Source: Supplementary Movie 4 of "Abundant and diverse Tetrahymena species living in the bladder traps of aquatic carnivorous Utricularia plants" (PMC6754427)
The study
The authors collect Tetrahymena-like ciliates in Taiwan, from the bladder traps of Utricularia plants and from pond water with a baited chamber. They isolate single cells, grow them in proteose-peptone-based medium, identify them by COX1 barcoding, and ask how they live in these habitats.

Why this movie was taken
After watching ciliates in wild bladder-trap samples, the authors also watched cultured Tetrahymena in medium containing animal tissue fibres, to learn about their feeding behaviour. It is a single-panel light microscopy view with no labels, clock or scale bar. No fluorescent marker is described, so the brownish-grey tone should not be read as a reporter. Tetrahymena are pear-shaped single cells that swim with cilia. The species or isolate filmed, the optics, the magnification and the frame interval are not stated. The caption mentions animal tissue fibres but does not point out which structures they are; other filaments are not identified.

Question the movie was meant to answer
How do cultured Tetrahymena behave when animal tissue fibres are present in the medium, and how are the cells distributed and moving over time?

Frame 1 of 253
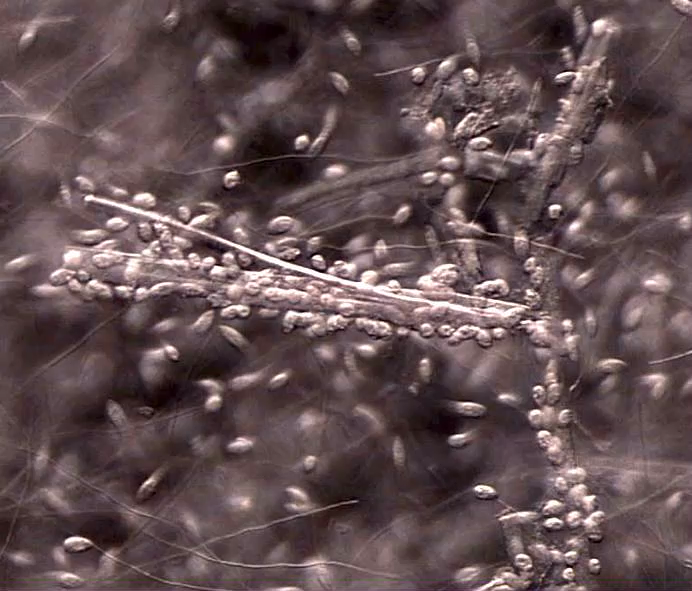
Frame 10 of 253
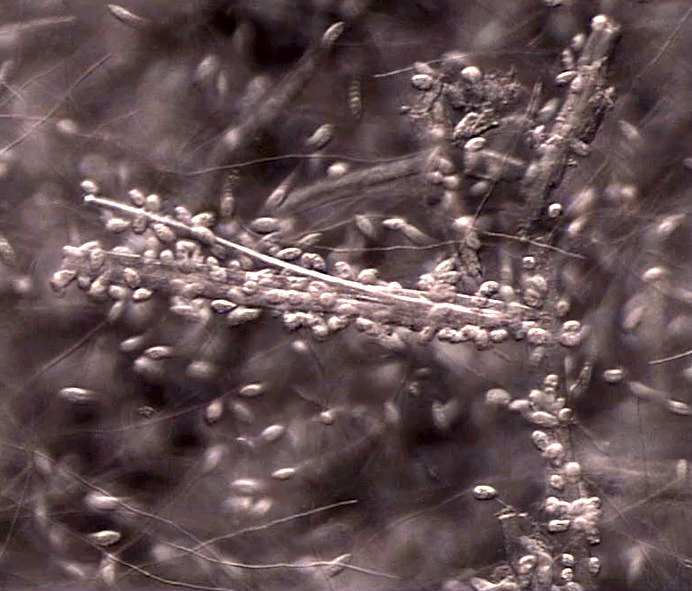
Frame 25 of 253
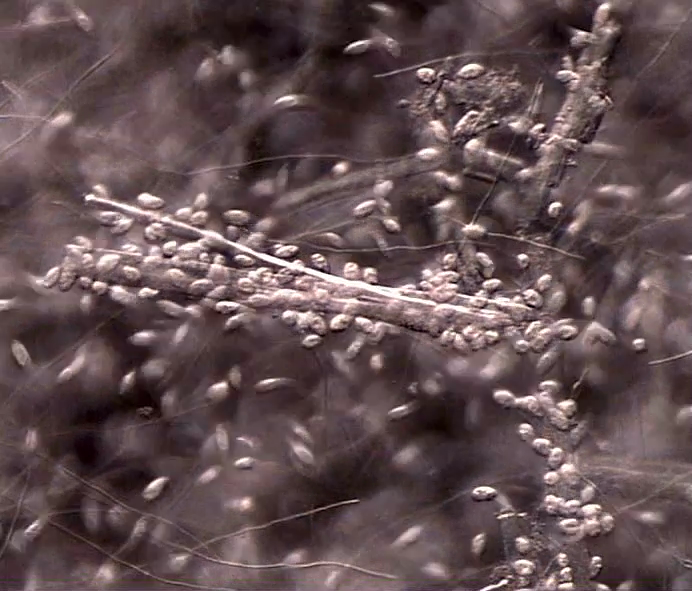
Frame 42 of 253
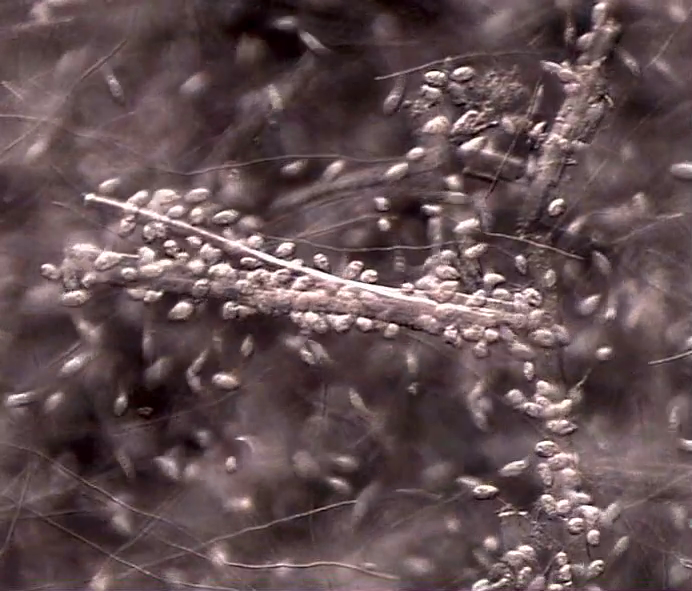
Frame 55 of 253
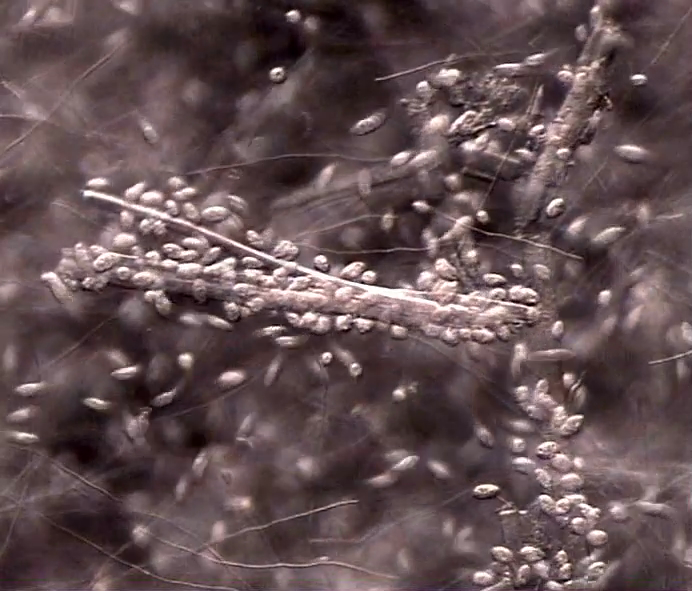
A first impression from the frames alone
The occupied tissue slowly pivots or bends about the junction instead of staying fixed. Seen: the free ends of the pale fibre and bundle rise over the movie, gradually and mostly in one direction. The junction end of the pale fibre and several thin filaments above and below keep almost the same position. The earlier notes treated the fibres as stationary, so they missed this. Stage drift alone would move everything together. Inference: many cells pushing with cilia on one side, unequal cell load, softening or relaxation of the tissue, or slow local flow could bend it. Ciliates moving their own food would matter mechanically, but the movie does not show the cause.

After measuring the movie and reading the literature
A ciliate-covered tissue fibre slowly bends upward
In one movie, the free end of one tissue fibre lined with ciliates swings steadily by about one cell length while most thin filaments tracked around it stay still, but whether the cells, a weak current or the tissue itself moves it was not tested.

No test of cause was possible: there is no cell-free fibre, no immobilised-cell control and no flow tracer, and the one load comparison I could make came out opposite to cells pushing from below. What follows concerns one fibre in one movie.

Cultured Tetrahymena crowd along torn animal tissue. One pale, straight strand splays from a thicker bundle, with cells on both sides and in the wedge between. The first reader said the occupied tissue slowly pivots while its surroundings stay put. For the pale strand this is right. The tip rises 21-24 pixels, about one cell length, almost steadily; 7 of 7 tracked columns on its outer part rise, while 5 of 5 filament positions tracked the same way stay within 2 pixels. Dust and lower filaments overlay exactly, and the projected length is unchanged, so this is mainly real in-plane movement.

Three details go against the wording. The strand flexes at mid-bundle, roughly x=300-420, not at the junction. The bundle first sinks and then rises in 3 of 4 columns, with traces that sometimes jump strands. And some other structures move too: a filament at x=560 rises about 7 pixels, another sways, and the upright debris shifts by 2-4.

What moves the strand is open. Clinging cells ride with it, and by my rough estimate one cell's thrust exceeds the drag on such a rod, so a small imbalance would be enough if the hinge is soft. That is inference. Against it, cells number about 5-6 on each side in three frames, and higher load below did not go with faster rise, though that measure was saturated. A current of about 0.1 pixel per frame would also be enough. Swimming cells drift upward on average in 3 of 4 regions, the same direction as the fibre; that may be current or attraction to food. Tissue relaxation also remains. I put cells and current level at about 35% each, relaxation at 25%.

Movies 1-3 contain no comparable fibre. The paper reports only strong attachment, as a hint of scavenging (Fig 4). The nearest work I opened describes Tetrahymena accumulating at fixed interfaces with asymmetric thrust. What is left as new is only that one occupied, flexible fibre moves.

The decisive test is to film one fibre before and after immobilising the cells, with passive beads to read the flow. Until then this is a modest, real, unreported movement of unknown cause.

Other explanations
Weak local current, including one driven by the cells (about 35%). For: only about 0.1 px/frame is needed; mean drift of moving cells is upward, the fibre's direction, in 3 of 4 regions (lower -0.38, right -0.38, left -1.06 px/frame; upper left +0.20), and the filament at x=560 also moves up. Against: these are swimming cells, whose bias may be attraction to the tissue and not flow; 5 of 5 tracked filaments stay within 2 px, though they may be anchored. Not excluded.

Passive relaxation, swelling or fraying (about 25%). For: frayed bundle, opening gap, smooth creep. Against: the bundle changes direction (3 of 4 columns) and the fibre briefly reverses. Not excluded.

Refocus, tilt, stage or stabilisation artefact (about 5%). Against: fixed dust and filaments, constant projected length. For: the fibre dims and broadens and the bundle changes brightness, so some axial roll or out-of-plane motion is possible.

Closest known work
Nearest opened: PMC8622496 (passages): Tetrahymena pyriformis accumulates at solid and air interfaces, contact suppressing beating and making thrust asymmetric. Same genus and clinging; differs in that the wall is fixed. Left as new: only that one occupied, flexible fibre moves; not that cells move it. PMC6754427 (source, opened): same movie, reports attachment only. PMC12854670 (passages opened): force balance of a sessile ciliate and its tether; principle only. Search openings only: PMC6284593 (ciliates sliding on interfaces), PMC12751016 (swimming E. coli alter bending of a magnetic particle chain), PMC13014229 (Chlamydomonas suspensions carry large particles by bioconvection). No openly licensed report of ciliates bending tissue found in a limited keyword search.

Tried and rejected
Whole-frame drift rejected. Hinge at the junction rejected. One-way bundle rise rejected. Load against angular velocity, 11 blocks: lower minus upper rho=-0.58 (p=0.06), lower alone -0.11 (p=0.75), upper alone +0.59 (p=0.06); none supports pushing from below, and the lower measure is saturated. Drift of swimming cells: upward in 3 of 4 regions, cannot separate flow from swimming. First optical-flow attempt returned nothing. Inner-angle trace jumped between parallel ridges and was discarded. Several patch matches slipped at low correlation and were not used. The last tracking script stopped before the mid, x=560 and upper filaments, so those rest on overlay and kymograph.

